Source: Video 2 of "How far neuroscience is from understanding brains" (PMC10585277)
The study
A theory article on obstacles to understanding brains. It uses earlier recordings as examples of how neuronal activity changes across both space and time. Here the visual areas of an isoflurane-anaesthetised ferret were recorded while a bar moved downwards, starting in the peripheral field of view; the retina was stationary.

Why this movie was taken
To follow membrane depolarization and spiking together over areas 17, 18, 19 and 21. It is a single hexagonal view of the cortex. Colour shows statistically significant depolarization (p < 0.01, Bonferroni corrected) from a voltage signal, on a bar from 0 (dark purple) to 1 (white); units are not given. The row of small holes marks electrode penetrations along the 17/18 border, which corresponds to the vertical meridian. A hole is black, and turns white when spiking at any cortical layer is significant (p < 0.01). Two white arrows mark reference positions. Areas are not labelled; 19/21 probably lie below 17/18. The printed t is in ms, presumably from bar onset, running from 82 to 798, about 1 ms per frame. No scale bar.

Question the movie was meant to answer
Where and when do depolarization and spiking occur across these visual areas while the bar moves?

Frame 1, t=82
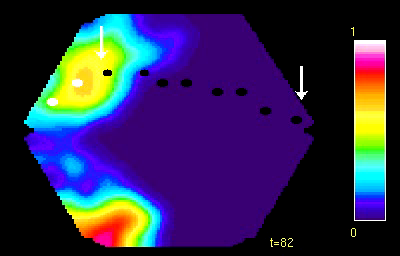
The system is a sheet of ferret visual cortex holding several linked maps of the visual field. Retinal signals arrive through the thalamus, and areas 17 and 18 exchange excitation with areas 19 and 21 through feedforward and feedback axons, while horizontal axons spread it within each area. The voltage signal, presumably from a dye, mostly reports pooled membrane potential in upper-layer dendrites and axons, much of it subthreshold. The electrodes along the 17/18 border, the vertical meridian, show where neurons actually fire, probably in other trials than the dye, as in this group's related work (PMC3691547, PMC5360108). As the bar descends, its representation should travel along that border, so the experiment can compare average depolarization with average spiking and ask how the areas interact.

At 82 ms the cortex is already responding, but only at one end of the maps, presumably where the bar's starting position is represented. One depolarized zone straddles the 17/18 border, and a stronger one, cut off by the field's edge, probably lies in 19/21, with only weak depolarization between them. This fits two maps receiving the same stimulus, though one frame cannot show which led. Only the two endmost sites spike significantly; the third is clearly depolarized yet not significantly spiking, so depolarization extends past detected firing. The rest of the border shows no significant response.

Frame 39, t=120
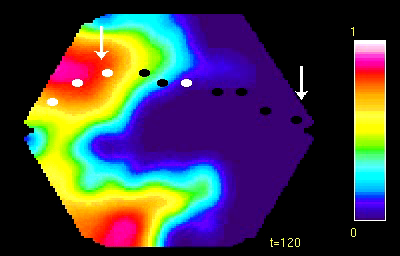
After about 20 ms with little net spread, both maps begin to recruit more cortex. The third border site starts spiking by 94 ms while the 17/18 zone is almost unchanged, suggesting its already depolarized neurons reached threshold. From about 106 ms, 17/18 depolarization strengthens and spreads along the border.

Area 19/21, probably, extends depolarization earlier, toward cortex representing later bar positions, and by 120 ms a strong bridge joins the two zones at the starting end. The bridge fits reciprocal feedforward and feedback excitation; it appears to build first from the 19/21 side, which favours feedback, though local horizontal spread remains possible.

Firing and depolarization do not share one front: the sixth site spikes by 114 ms beside only weak or absent depolarization, while the more depolarized fourth and fifth stay silent. Deep-layer spikes poorly seen by the dye could explain this. The peaks barely advance, so this is probably spread ahead of the bar's representation.

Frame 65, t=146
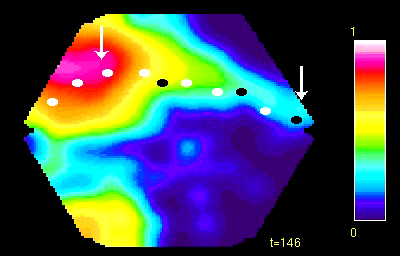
Cortex along the 17/18 border is now depolarizing far ahead of the bar. The main zone advances from the starting end, but a separate patch grows near the second arrow from about 124 ms, and by 142 ms the two join into a continuous band. That distant start argues against a single horizontally spreading wave and fits targeted input, probably feedback from 19/21. The source study describes such restricted pre-depolarization along the future path.

Probable 19/21 cortex behaves in the opposite way: its peak declines from 124 ms, while its forward extension reaches farther until about 138 ms, then breaks up by 146 ms. This sequence is compatible with excitation being handed back to 17/18 as 19/21 repolarizes, but does not prove it.

Firing recruits the fourth site by 124 ms, the seventh by 130 ms, before strong local depolarization, and the ninth by 142 ms. The fifth, eighth and tenth stay silent. The strongest 17/18 depolarization remains near the starting end, so the bar's own representation has barely moved.

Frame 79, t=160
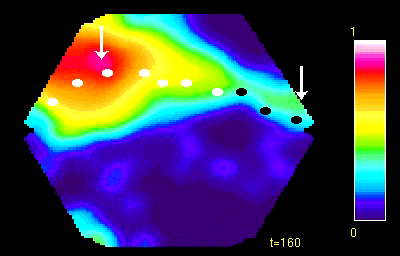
Areas 17/18 now hold their depolarization while probable 19/21 falls nearly silent. The 19/21 zone shrinks toward its starting end, and its bridge to 17/18 breaks up around 154 ms, leaving an isolated patch that fades by 160 ms. Inhibition, adaptation or the end of a transient onset drive could cause this repolarization. Because the 17/18 band outlasts it, continuing strong 19/21 feedback seems unnecessary to maintain the band; thalamic input and local recurrent excitation probably help sustain it.

Within 17/18, the outer starting end repolarizes most, so the weakening peak narrows to cortex around the third site. This may be the first sign of the bar's representation moving, but it arises from loss behind the peak rather than a clear advance ahead.

Firing joins at the fifth site by 154 ms, filling the gap within the depolarized band. The ninth site stops by 160 ms although nearby depolarization has slightly strengthened, showing again that this pre-depolarization does not guarantee detectable spiking.

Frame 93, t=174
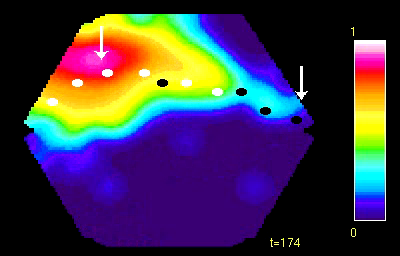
Areas 17/18 now concentrate their depolarization nearer the starting end and let go of the most distant cortex. Probable 19/21 loses its last patch between 166 and 170 ms, yet the 17/18 peak beside the first arrow strengthens again and the band around the fourth to seventh sites deepens. Renewed growth without detectable 19/21 depolarization supports local recurrent excitation and thalamic drive from the bar as the main support here.

The far end near the second arrow weakens from about 166 ms, and the tenth site is almost fully repolarized by 174 ms. Cortex that has not yet received the bar probably lacks direct thalamic drive, so its pre-depolarization may fade once feedback wanes; inhibition is another possibility.

The fifth site stops spiking by 170 ms although local depolarization persists, so firing again separates from the voltage signal. The peak has not advanced, so its earlier narrowing was probably not the start of the bar's movement.

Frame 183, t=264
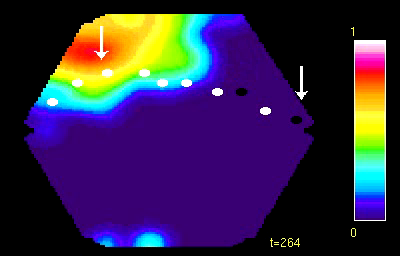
Areas 17/18 now withdraw depolarization from the bar's future path while keeping a peak at the cortex still presumably driven by the bar. The peak stays beside the first arrow, weakening after 190 ms and partly recovering by 264 ms, so its representation has not clearly advanced. Fading ahead is not monotonic: cortex around the eighth and ninth sites loses most depolarization by 190 ms, regains some by 204 to 218 ms, then loses it by 250 ms. Since probable 19/21 stays nearly silent during that rebound, horizontal input or unresolved activity may contribute, and waning feedback alone is too simple.

Firing does not follow this withdrawal. The fifth site resumes by 200 ms, and the ninth starts at 220 ms, late in the weak rebound, then keeps firing after it fades. At 264 ms both the seventh and ninth spike without significant depolarization. Deep-layer neurons may be firing while inhibition balances excitation in upper layers.

From about 222 ms a small depolarized patch appears at the far 19/21-side edge, near where 19/21 first responded, and a second joins it by 240 ms; their area and cause remain uncertain.

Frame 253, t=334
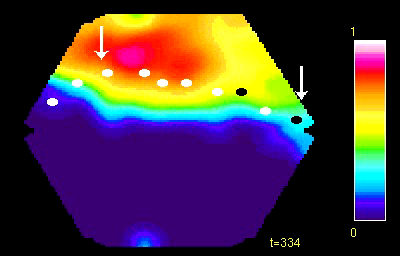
Areas 17/18 now move their strongest depolarization along the border and then recruit the bar's future path again. Until 286 ms the zone tightens and its peak slips back toward the starting end; the peak then passes the first arrow around 310 ms and lies between the third and fourth sites by 334 ms. Because the first site's cortex has repolarized behind it, from about 276 ms, this is the first convincing advance of the bar's presumed representation.

Ahead of it, depolarization spreads slowly from about 298 ms, then surges to the border's far end between 322 and 334 ms, much faster than the peak moves. A faint patch beside the ninth site precedes the surge, suggesting distant input as well as horizontal spread. Probable 19/21 stays almost silent, so visible feedback-area depolarization is not needed this time, although activity below significance and unseen deep-layer or off-field feedback remain possible.

Firing again separates from the voltage signal at both ends. The first site keeps spiking in its repolarized cortex. The tenth spikes from 284 to 312 ms in undepolarized cortex but is silent as depolarization arrives; the ninth likewise pauses from 320 to 330 ms just as the surge reaches it, then resumes. The eighth stays silent despite strong depolarization.

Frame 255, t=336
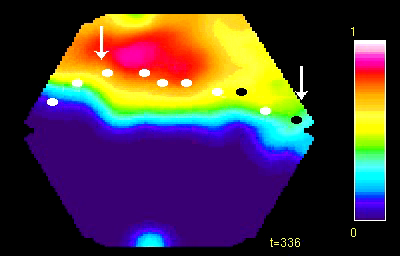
Areas 17/18 keep building excitation across nearly the whole mapped path, and within 2 ms they gain it at several separate places at once. Around the ninth and tenth sites depolarization deepens and bulges across the border toward probable 19/21, but cortex near the second site at the starting end, and a stretch of margin below the third and fourth, strengthen about as much. The peak gains less, widening toward the fifth and sixth sites. So simultaneous a step at separated places fits shared or converging input better than one wave travelling from the peak, although local recurrent excitation could amplify it. Because the gain includes cortex behind the peak, it is not purely a priming of the path ahead.

At the far edge of probable 19/21, a small isolated patch strengthens in the same step. It could be the start of renewed higher-area activity, but the field cuts it off, and the cortex between it and 17/18 remains without significant depolarization, so a feedback link is only a guess.

Firing does not change: the eighth and tenth sites stay silent as nearby depolarization grows, so this added excitation is still not enough for detectable spiking there.

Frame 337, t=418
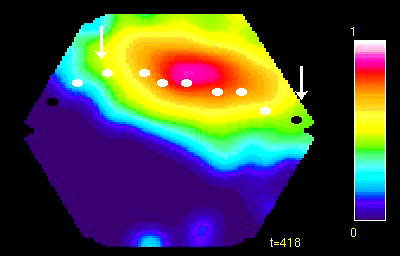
Areas 17/18 now carry their strongest depolarization well along the bar's path, but they move it in a step. By 350 ms the peak has shifted from near the fourth site to between the fifth and sixth while the old peak fades in place. It then holds near the sixth until about 404 ms and broadens toward the seventh by 418 ms. Cortex already primed ahead probably gains thalamic drive as cortex behind loses it, so a handover between neighbouring populations fits better than a steadily gliding wave.

Behind the peak, the starting end progressively repolarizes. The first site stops firing by 388 ms, roughly 110 ms after its own surroundings lost their depolarization, so its spikes far outlasted the upper-layer signal. Ahead, the eighth site fires from 358 ms, before its local depolarization strengthens most; the tenth remains depolarized but silent.

Probable 19/21 shows only weak patches from 350 ms. A faint chain joins them to 17/18 around 404 ms but is gone by 418 ms, so any renewed exchange between areas is tentative.

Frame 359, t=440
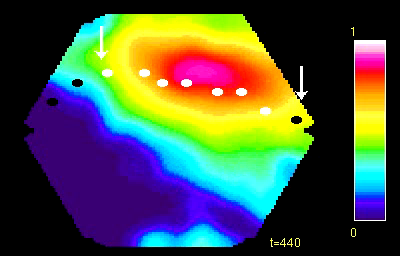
Areas 17/18 now spread excitation toward probable 19/21, mainly beside cortex representing later bar positions. The depolarized margin there creeps outward until about 430 ms, then advances much faster. The two small patches at the far 19/21 edge strengthen too and merge by 440 ms, when weak depolarization just links them to the advancing margin. Unlike the first bridge, this one grows largely from the 17/18 side, which fits feedforward drive or horizontal spread. Because the edge patches grow in parallel, 19/21 is probably also receiving input of its own or sending feedback. Renewed exchange is therefore more plausible than at 404 ms, but the link is only just forming.

The 17/18 peak stretches slightly from the sixth site toward the seventh, and cortex at the ninth and tenth depolarizes further, so the path ahead is still being primed.

The second site stops spiking by 430 ms although its depolarization barely changes, while the tenth stays silent despite stronger depolarization. Firing thus withdraws behind the bar's presumed representation without a matching local repolarization, perhaps through inhibition or lost thalamic drive.

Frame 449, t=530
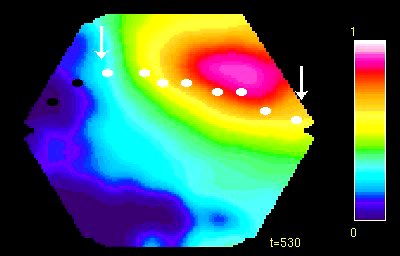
Probable 19/21 cortex now rejoins 17/18 in a brief, broad wave of excitation. Beside later bar positions the bridge fills in by 454 ms, while a faint patch appears ahead of the main margin, toward the starting end. By 470 ms depolarization spans most of 19/21. This patchy start fits distributed feedforward input amplified locally better than one smooth horizontal front. From about 486 to 514 ms the wave weakens and retreats, perhaps through inhibition or adaptation, leaving weak depolarization.

As 19/21 recruits, the 17/18 peak broadens from the seventh site toward the eighth; loss behind then leaves it near the eighth by 530 ms, another handover. Feedback may help, but thalamic drive could suffice.

The tenth site finally fires by 500 ms, after the 19/21 maximum, with little immediate change in its depolarization. At the abandoned starting end, the first site fires again from 450 to 494 ms despite little or no depolarization, suggesting deep-layer activity accompanying the wave.

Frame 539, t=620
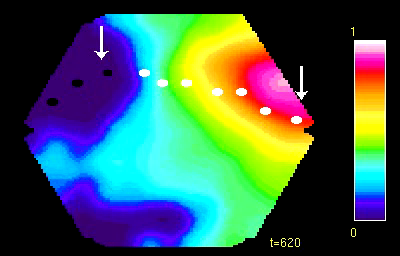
Areas 17/18 now carry their strongest depolarization to the far end of the mapped path, while cortex the bar has presumably left shuts down. The peak shifts in small increments from beside the eighth site toward the second arrow, where the field cuts it off by 620 ms. This looks more like a gliding representation than the earlier steps, probably because thalamic drive now moves through cortex already primed and firing. Depolarization at the tenth site strengthens as the peak approaches.

Behind it, repolarization passes the third site, which stops spiking at 564 ms as the margin reaches it and is fully repolarized by about 582 ms, and nearly reaches the fourth. Here voltage and firing are lost almost together, unlike at the second site, which fell silent about 100 ms before its depolarization went. That fits withdrawal of both thalamic and recurrent drive, although net inhibition that follows excitation over the same cortex with a delay, known from this preparation (PMC5360108), would look similar.

Probable 19/21 does not follow this withdrawal. From about 590 ms its depolarization deepens on the later-position side and, by 606 ms, extends to the opposite edge while adjacent 17/18 stays repolarized. That suggests renewed feedforward input or spread within 19/21, not simple spillover.

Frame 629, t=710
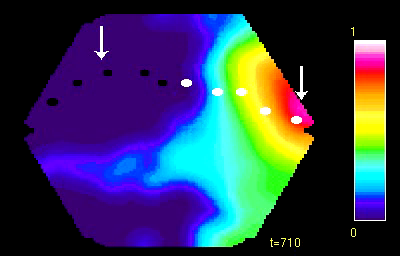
Areas 17/18 are now switching off behind the bar's presumed representation, slowly and then quickly. The repolarized margin lingers near the fourth site until about 666 ms, then passes the fifth and sixth and nears the seventh by 710 ms. Losing thalamic drive probably also weakens the recurrent excitation that held this cortex depolarized, although active inhibition could speed the collapse.

The peak slips toward the tenth site and second arrow, weakening after a brief recovery at 680 ms. The field edge hides whether its drive is fading or simply moving beyond view.

Firing changes its order relative to the voltage. The fourth site stops by 624 ms and the fifth by 668 ms, each 10 to 20 ms before its cortex is fully repolarized, so spiking fails first as depolarization wanes. The sixth does the reverse, still firing at 710 ms in cortex repolarized since about 700 ms, perhaps from deep layers.

Probable 19/21 retreats toward later positions, but its far corner there dips at 634 ms and strengthens until 680 ms while nearby 17/18 shows no matching rise. This supports partly independent input or local excitation.

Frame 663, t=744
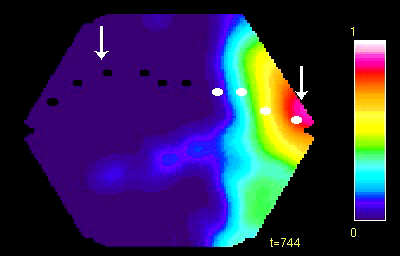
Areas 17/18 continue to shut down behind the bar's presumed representation. The repolarized margin reaches the seventh site, and depolarization at the eighth and ninth weakens. The peak, cut off by the field edge, narrows but holds its strength beside the tenth site, so thalamic drive probably persists there while cortex behind loses it.

Probable 19/21 loses its strip toward the starting end faster. The strip thins until about 726 ms, then largely collapses by 734 ms, leaving weak, separate patches. It fades in pieces as well as from its tip, suggesting that weak local recurrent excitation fails once shared input drops, though inhibition could contribute. Nearer the far corner, moderate depolarization survives as its own small peak, separated from 17/18 by a weaker zone, which again favours partly independent input or local excitation.

The sixth site stops firing at 744 ms, about 40 ms after its surroundings repolarized. This reverses the third to fifth sites, where firing went first. Deep neurons may lose their drive later: for the same downward bar, deep layers at the centre of the field fired until 730 ms in related work, upper layers only until 530 ms (PMC4987378). The stricter, Bonferroni-corrected voltage test could also hide weak residual depolarization.

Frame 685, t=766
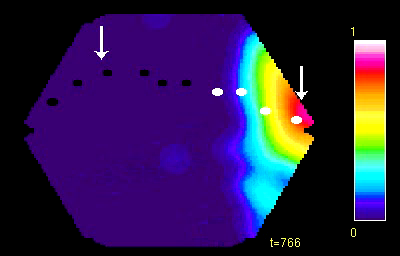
Probable 19/21 now loses most of its remaining excitation, while 17/18 holds its peak beside the tenth site. By 748 ms the two nearer 19/21 patches have fused into one and separated from the depolarized margin. The fused patch stays about as strong until 750 ms, so contact with that margin was not needed to sustain it; residual local excitation or distributed input probably was. It then fades quickly to a trace by 762 ms.

The far-corner 19/21 peak rises slightly around 748 to 750 ms, then falls over the same period. This joint decline suggests loss of a shared drive or common inhibition. Because the 17/18 peak barely weakens, it probably relies on thalamic and local input more than on visible 19/21 feedback.

Behind the peak, 17/18 repolarizes up to the eighth site, faster after about 758 ms. The seventh site still fires in repolarized cortex, as the sixth did, so spiking that outlasts upper-layer depolarization is recurring at the trailing side.

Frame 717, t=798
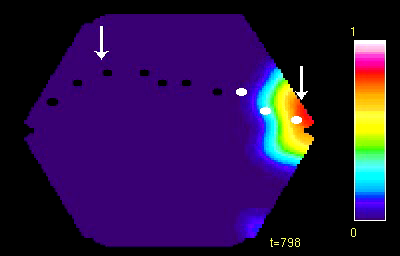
Probable 19/21 now switches off almost completely, while 17/18 keeps a shrinking focus at the end of the mapped path. The far-corner 19/21 peak collapses within about 4 ms, by 770 ms, and its weak remnants vanish by 786 ms. The faint corner patch that returns by 794 ms is probably activity hovering near significance rather than a new wave.

Areas 17/18 lose ground more slowly. Their margin passes the eighth site by about 778 ms and reaches the ninth by 798 ms, when the focus beside the tenth site finally weakens. Outlasting visible 19/21 again favours thalamic and local recurrent support. The field edge hides whether the bar's representation is fading or moving on, but this group's downward bar sweeps for 825 ms (PMC3691547), so moving on is plausible.

The seventh site stops firing by 770 ms, about 30 ms after its surroundings repolarized, while the eighth still fires in repolarized cortex. Spiking thus trails upper-layer depolarization at the sixth to eighth sites, whereas it stopped first at the second to fifth. Depolarization and spiking travel the same path on different schedules, and neither consistently leads.

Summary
Areas 17/18 and probable 19/21 map the same visual field. Thalamic drive, local recurrent excitation and inter-area axons probably shape their depolarization together. At 82 ms both maps respond at the presumed starting position. By 120 ms they are bridged, and from 124 to 146 ms 17/18 depolarizes far along the bar's future path. Probable 19/21 then nearly shuts down by 170 ms, while 17/18 keeps a strong peak. The path ahead fades by 250 ms and is recruited again at 322 to 334 ms.

The main peak first clearly advances around 310 ms, shifts by handovers to the sixth site by 418 ms, then slides to the second arrow by 620 ms. Probable 19/21 rejoins from 440 to 470 ms, weakens, and strengthens again from 590 ms. Cortex behind the peak repolarizes, 19/21 is almost silent by 786 ms, and at 798 ms only the end of the path remains strongly depolarized.

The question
The movie answers this partly. It clearly shows where 17/18 depolarizes and when: the starting end (82, 174 ms), mid-path (418 ms), the far end (620, 798 ms). Firing keeps its own schedule. It starts out of order (the sixth site before the fourth, the eighth at 358 ms), but ends in order from the second site (428 ms) to the seventh (770 ms). The tenth site is depolarized yet silent at 418 ms, while the eighth fires in repolarized cortex at 798 ms.

Area-specific timing is weaker, because areas are unlabelled, the field cuts off peaks, and spikes were sampled only along the 17/18 border. 19/21 firing is therefore unknown, and recording begins after the response has started. Spikes and voltage were probably recorded in separate trials, as in this group's related work (PMC3691547, PMC5360108), and were tested differently, so small timing differences between them are uncertain. Thresholded maps hide weak activity, and causal direction is not shown.

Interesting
1. The order in which voltage and spiking end switches along the path. Spiking stopped first at the second to fifth sites (by about 100 ms at the second, 10 to 20 ms at the others), but outlasted depolarization by about 40 and 30 ms at the sixth and seventh, and by about 110 ms at the first. Deep layers may release later than upper ones: for the same bar they fired at the field's centre from 190 to 730 ms, against 300 to 530 ms in upper layers (PMC4987378). The order is clear in this display, but a stricter voltage test could exaggerate trailing spikes. Simultaneous laminar probes and dye imaging with matched thresholds would test it.

2. The two bridges seem to grow in opposite directions: from 19/21 near 120 ms, but largely from 17/18 near 440 ms. The early direction agrees with activity travelling back from 19/21 in related recordings (PMC3691547). The dominant flow may switch from feedback to feedforward. Confidence is moderate for the first bridge and low for the second, since shared input could mimic this. Simultaneous laminar recordings and brief silencing of 19/21 at each time would help.

3. The path ahead was depolarized, released and recruited again, the second time with 19/21 almost silent. Horizontal or thalamic input may therefore prime cortex without visible feedback. The recurrence is fairly certain, the mechanism a guess: the paper's Video 3, a continuous map without this threshold, keeps a weak positive signal in 19/21 at similar times, so silence here may only mean below significance. Stopping or reversing the bar before 322 ms, and silencing 19/21 then, would test it.

